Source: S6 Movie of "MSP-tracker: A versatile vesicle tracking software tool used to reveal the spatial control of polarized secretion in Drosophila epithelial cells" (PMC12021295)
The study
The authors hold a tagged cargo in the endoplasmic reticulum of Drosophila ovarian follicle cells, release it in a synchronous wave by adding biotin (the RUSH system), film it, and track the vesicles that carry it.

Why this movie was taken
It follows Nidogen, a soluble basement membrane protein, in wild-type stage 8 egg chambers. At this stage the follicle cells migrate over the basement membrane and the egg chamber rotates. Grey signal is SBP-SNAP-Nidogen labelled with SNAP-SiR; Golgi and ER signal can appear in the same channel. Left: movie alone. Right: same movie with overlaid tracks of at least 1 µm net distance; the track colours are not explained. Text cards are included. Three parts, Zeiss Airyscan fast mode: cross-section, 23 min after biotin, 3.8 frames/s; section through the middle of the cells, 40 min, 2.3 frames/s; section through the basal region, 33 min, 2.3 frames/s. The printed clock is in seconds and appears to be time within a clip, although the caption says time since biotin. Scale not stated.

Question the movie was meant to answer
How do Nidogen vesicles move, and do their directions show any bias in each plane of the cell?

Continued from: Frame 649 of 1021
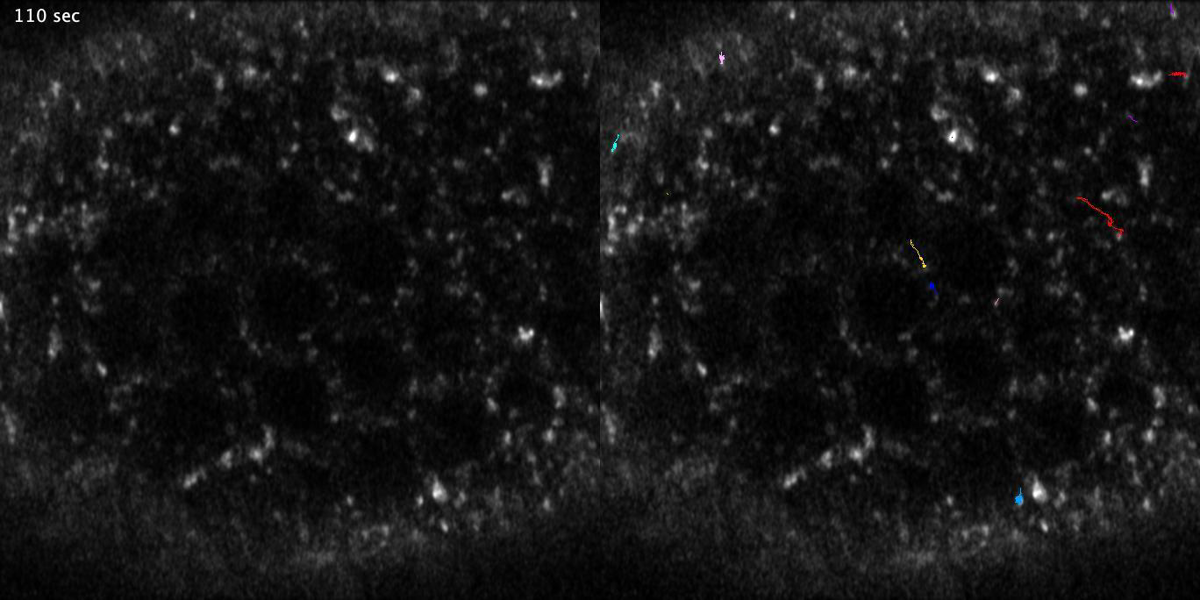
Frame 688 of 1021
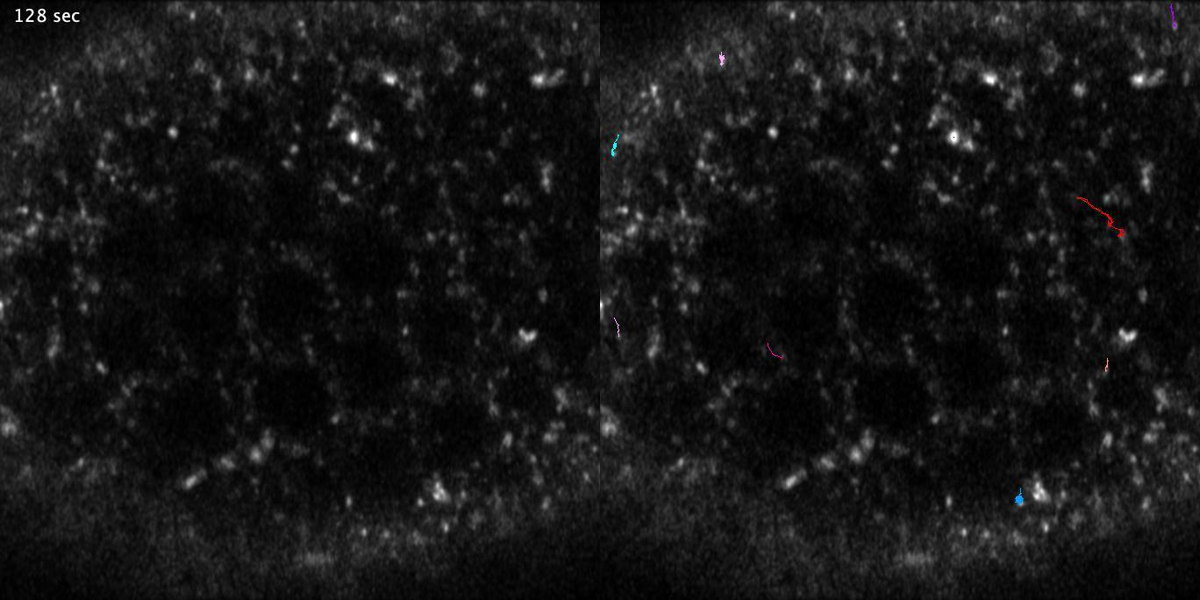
Nidogen carriers at mid-height mostly wait, with brief runs that often bend, as expected if they pause between microtubules or follow ones curving around organelles. One carrier toward the margin jitters until about 116 seconds, then moves away, arches over and comes back down alongside its start by 124. Another doubles back within a few seconds near 122. Switching between microtubules or between opposing motors could reverse a carrier, but the smooth arch fits a curved path better. A third makes a short, curved passage between neighbouring nuclei around 113 seconds, so nuclei probably help shape the available routes.

Several carriers seen earlier, including the one beside the bright cluster, stay nearly in place for all 18 seconds, so the wait can far outlast a run. The opposed pair between nuclei has lost its tracks by 113 seconds, perhaps by leaving the plane. New runs still show no obvious shared heading.

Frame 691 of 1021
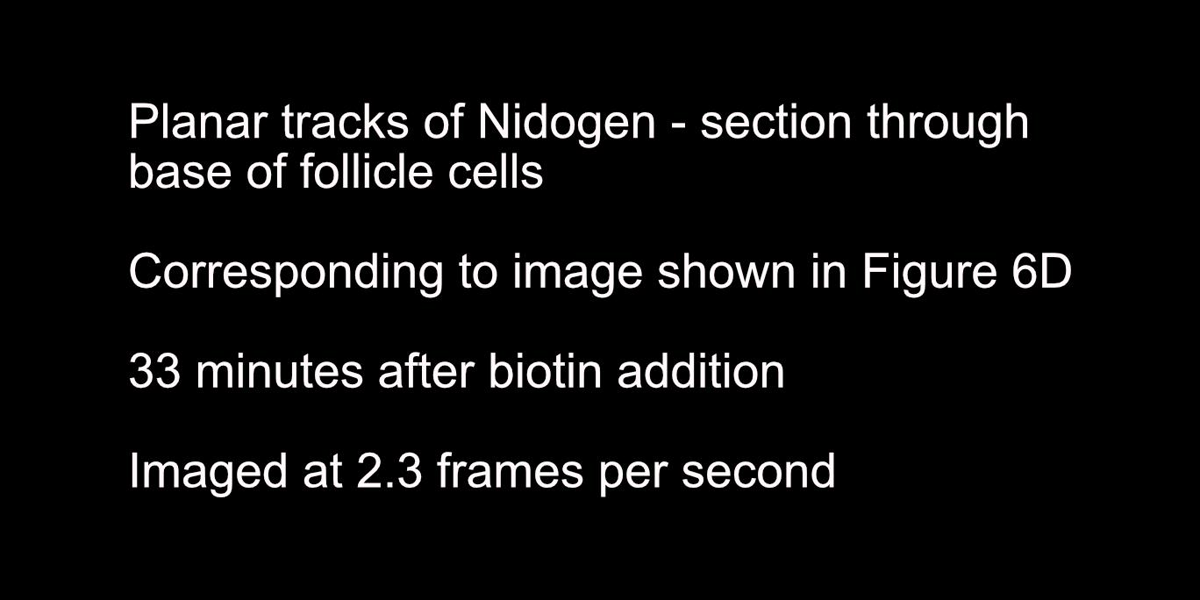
The follicle cells are out of view as the mid-height clip ends, so this card adds no new behaviour; it sets up the test at their base, where carriers approach their secretion sites.

Here the microtubule geometry should matter most. In other work on rotating egg chambers, basal microtubules align with the migration axis, and their growing plus ends are biased away from the direction of rotation. Carriers that switch to these microtubules should run back and forth along one axis more strictly than at mid-height, and kinesin-driven runs should favour the rear of each cell. That would suit delivery near the trailing edges, where most basement membrane protein has been found to exit, through the rear lateral surface (PMC10939200). Random headings would weaken this idea.

The sampling rate matches the mid-height clip, but 33 minutes is earlier than its 40, so this is not a later stage of the same wave. The migration direction will have to be read from slow movement of the cells themselves, or tracks can show alignment but not whether carriers head to the rear.

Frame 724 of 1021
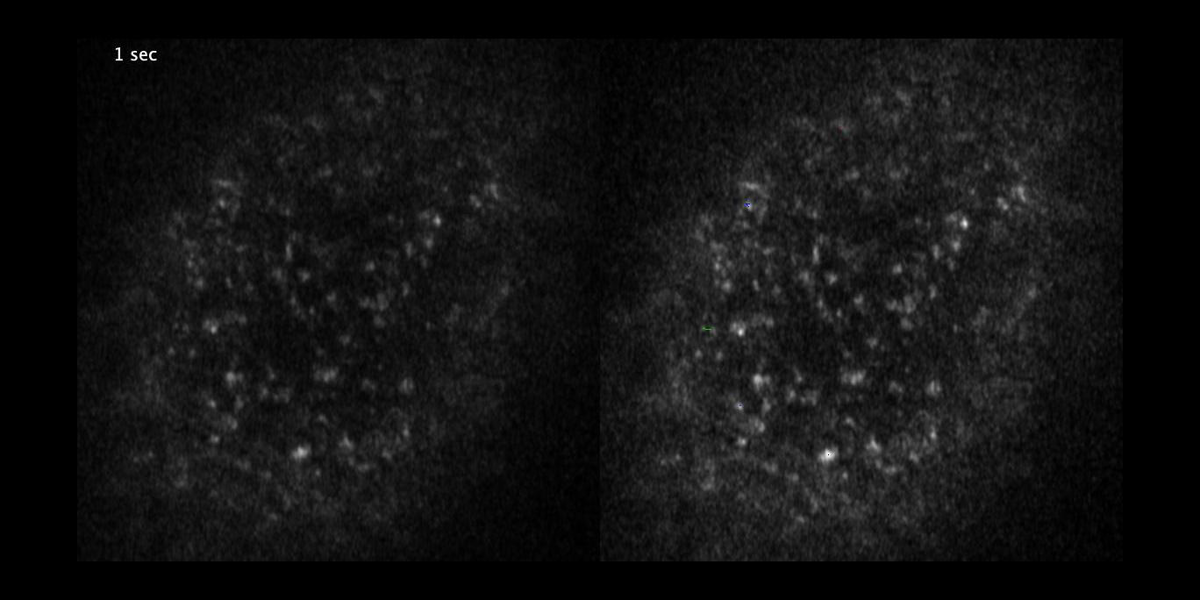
The follicle cells are now cut near their base, where Nidogen sits in many separate puncta over a dim background. The large, rounded dark areas seen around mid-height nuclei are not obvious here, as expected for a plane below most nuclei. The smaller puncta could be carriers; the few larger, brighter patches are more likely Golgi stacks, since fly Golgi are dispersed, or crowded carriers. Their presence suggests that cargo is still spread between processing and delivery at 33 minutes.

Some puncta form a loose oblique row. They could lie along a shared microtubule bundle or a cell edge, but static spacing cannot tell these apart from chance. Because the egg chamber is curved, the hazy margin is probably the most basal part, where basement membrane, basal ER and blur could all contribute.

Only two very short tracks have begun after one second, so alignment with the migration axis remains untested.

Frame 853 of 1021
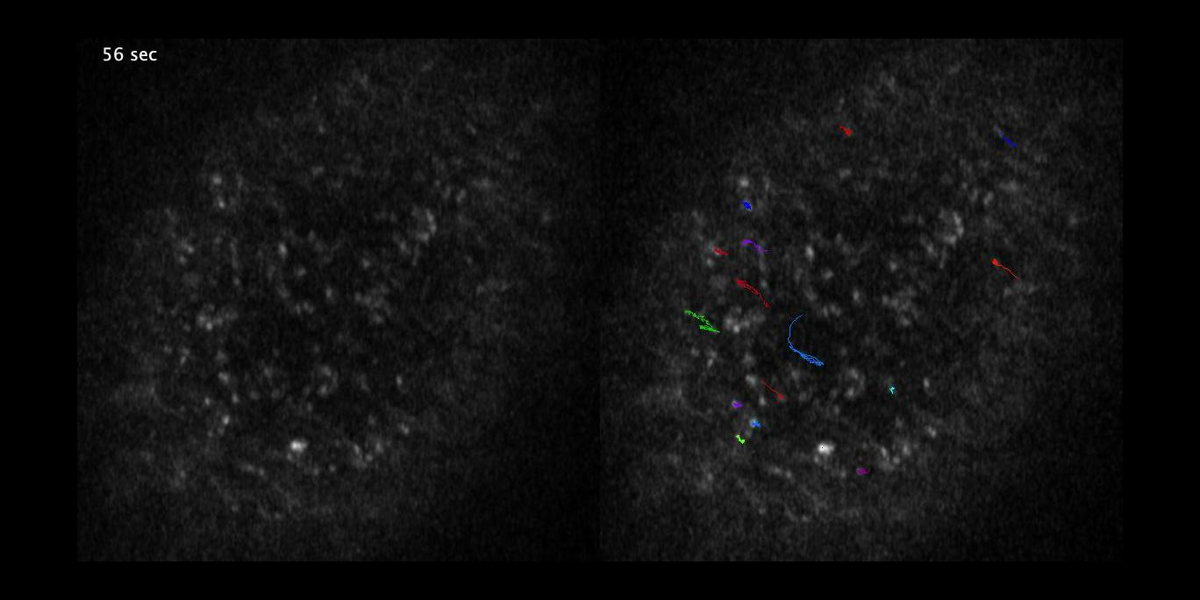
The follicle cells move Nidogen near their base largely back and forth along one shared axis: about 17 of 20 clear displacements lie within 45 degrees of it, more tightly than in the opening part of the mid-height clip. Most of the longer displayed tracks lie nearly parallel, even on opposite sides of the field, as expected if carriers use the aligned basal microtubules. The clearest switch is a carrier that follows a curve by 37 seconds, joins the shared axis, then reverses by 46 and retraces that stretch. Two others, closer to the margin, also repeatedly retrace short paths. Opposing motors, or microtubules of mixed polarity in one bundle, could cause this shuttling.

The bright patches and puncta also creep together along this same axis, the brightest by less than its own width in 55 seconds. Such a shared, one-way creep probably shows the direction in which the cells migrate, although sample drift could look alike. It also carries waiting carriers slowly along. Measured against it, axis-aligned runs split about evenly, nine toward the front and eight toward the rear, so the alignment prediction gains support and the rearward bias does not. The brightest patch keeps its place among its neighbours, more like Golgi. The loose row of puncta noted earlier runs roughly across the track axis, so a shared microtubule bundle now looks less likely for it.

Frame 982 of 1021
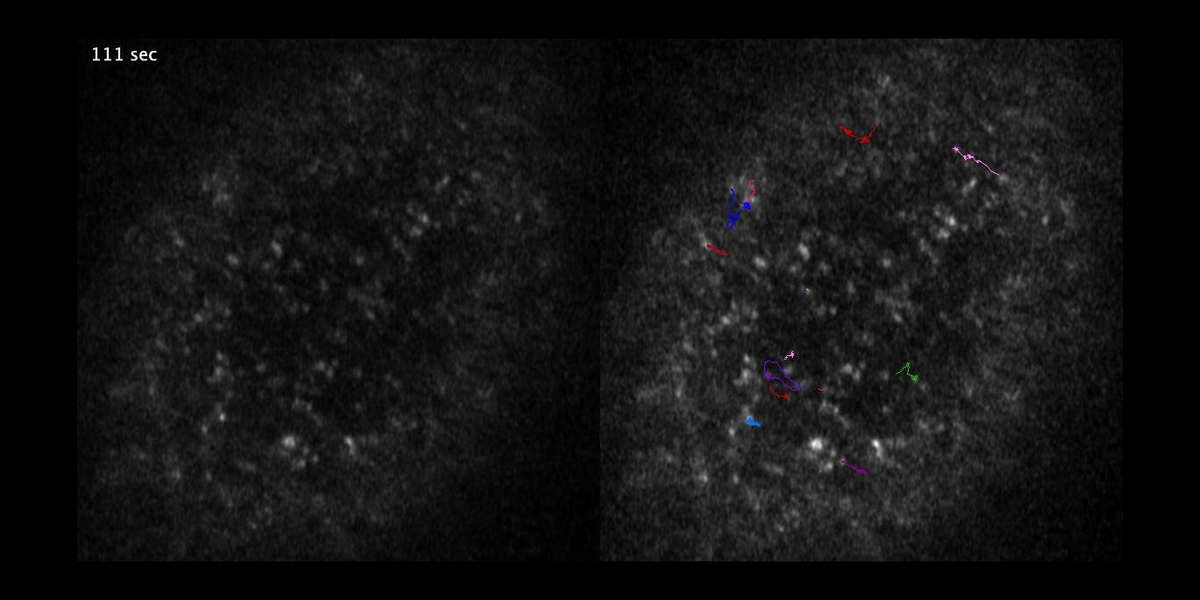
The follicle cells keep much of the basal Nidogen traffic on the shared axis, about 14 of 19 clear displacements, but carriers also leave it, so the alignment is a tendency. One carrier advances along the axis between about 75 and 93 seconds, away from the direction in which the cells creep and so probably rearward. On another stretch, a carrier runs rearward from about 59 to 65 seconds and starts back; from about 86 to 90 seconds a new track begins where that run ended and follows nearly the same line forward. This suggests a bundle used in both directions, though one carrier lost and found again would look the same.

Other carriers turn away. One waits until at least 65 seconds, then runs steeply off-axis by 75; another jitters, steps across the axis, and later moves off in a new direction. A third curves through a loop by 102 seconds, partly along the axis. Switching at microtubule crossings, or travel through less ordered cytoplasm just above the base, could explain these turns.

Some carriers still stay nearly in place relative to the cells, which go on creeping together along the axis. Axis-aligned runs favour the rear slightly here, about nine to five, too few to establish the predicted bias.

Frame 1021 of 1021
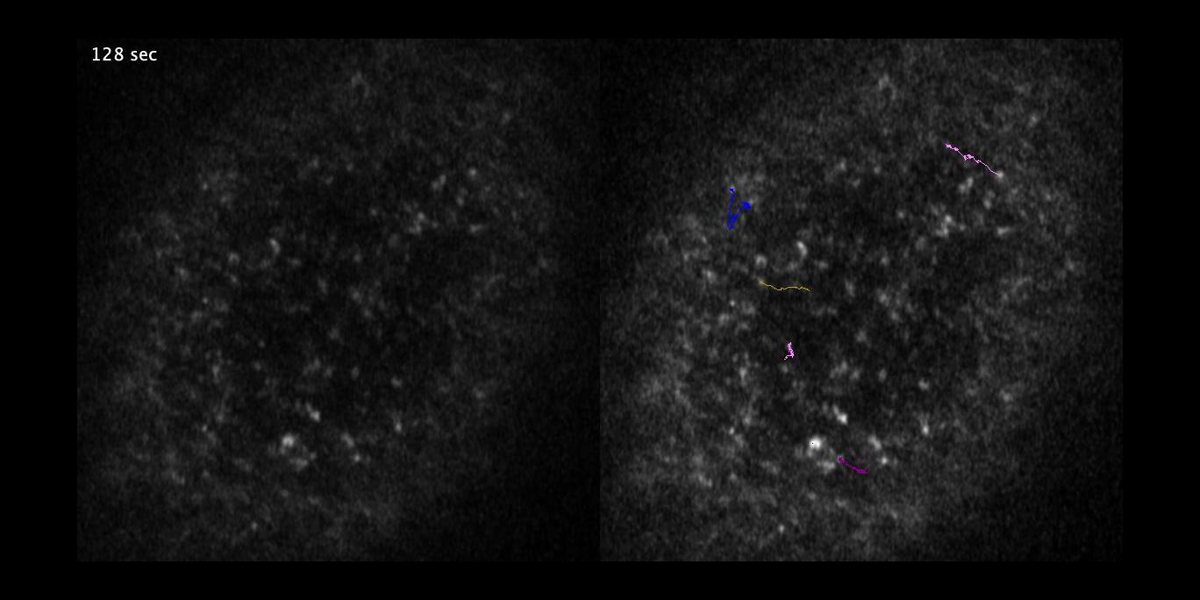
The follicle cells still move basal Nidogen along or close to the shared axis, and the clearest new runs now head the same way along it. Three carriers at separate sites set out in this direction: one covers a short path by about 123 seconds, one on the opposite side advances less far, and a third extends from about 114 to 128 seconds if its intermittent track is one carrier. A fourth runs the same general way, somewhat more obliquely, by 117. This is also the way the cells creep, so these runs probably go toward the leading edge, opposite to the predicted rearward bias. Minus-end-directed dynein on microtubules whose plus ends point rearward could produce this, but the sample is small and earlier runs went both ways.

Over the whole clip the puncta and the brightest, Golgi-like patch shift together along the track axis, while several outer parts of the streaky haze keep their pattern in place. If that haze is basement membrane, the cells are migrating over it. Several waiting or looping carriers lose their tracks, through secretion, loss of focus or failed linking.

Across the clips, carriers move both ways with more basal than apical displacement in cross-section, along a loose axis without a preferred direction at mid-height, and more clearly along the migration axis basally, with no consistent preference for front or rear.

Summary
Follicle cells make Nidogen in the ER, pass it through dispersed Golgi stacks and load it into carriers, probably moved by kinesin and dynein, for secretion into the matrix they crawl over.

In cross-section (23 min after biotin; clip 0–77 s), carriers shuttled both ways, with more net displacement basally. One crossed most of the way and entered the basal band by about 22 s; another covered a little under half the depth basally at 36–41 s; several ran basally between about 66 and 77 s.

At mid-height (40 min; clip 0–128 s), carriers mostly waited, then made short, often curved runs between nuclei. Runs lay loosely along one line but went both ways. Bright clusters, probably Golgi, kept their arrangement while nuclei and clusters crept together along roughly that line.

Near the base (33 min; clip 0–128 s), tracks aligned with one axis, with reversals and off-axis turns. Puncta crept together along this axis while parts of the outer haze stayed still, probably cells migrating over basement membrane. Several late runs (111–128 s) went the way the cells were moving. No secretion event was resolved.

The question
The movie answers partly. Nidogen carriers move by interrupted, bidirectional runs, with pauses, reversals and curves. In cross-section, displayed tracks with clear apical-basal displacement went basally roughly two to three times as often as apically (about 37 to 14; frames 61–359), although one carrier's journey may count more than once. At mid-height (frames 391–689) there was a loose axis, about 50 of 70 displacements within 45 degrees of the line of cell movement, with no preferred direction along it. Near the base (frames 723–1021) about 33 of 42 displacements lay within 45 degrees of that line, roughly 19 forward and 14 rearward, so alignment is supported but a rearward bias is not. These are single clips, tissue movement was subtracted approximately, and the migration direction is inferred, not marked.

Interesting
1. Cells and cargo move on the same axis: puncta in the basal plane creep together while parts of the streaky haze do not, and carrier runs line up with that creep. Alignment is fairly certain; that the creep is egg chamber rotation is likely, since the estimated mid-height speed, near 0.4 µm per minute if nuclei are about 5 µm wide, is close to published rates (PMC5720821). A basement membrane marker imaged with Nidogen would test it.

2. Basal carriers reversed and retraced their paths (37–46 s), one stretch was used rearward (59–65 s) and then forward (86–90 s), and the late runs went forward. Opposing motors on one carrier, or mixed-polarity bundles, are guesses. Acute kinesin or dynein inhibition, with EB1 comets marking polarity, could separate them.

3. Some carriers waited for tens of seconds; one bright apical punctum stayed put until about 28 s, then shifted basally, and another waited from about 29 to 46 s. They may be tethered, awaiting motors or still leaving the Golgi. The waits are clear, their cause is not. Golgi and motor markers, with brief microtubule depolymerisation, would help distinguish these.

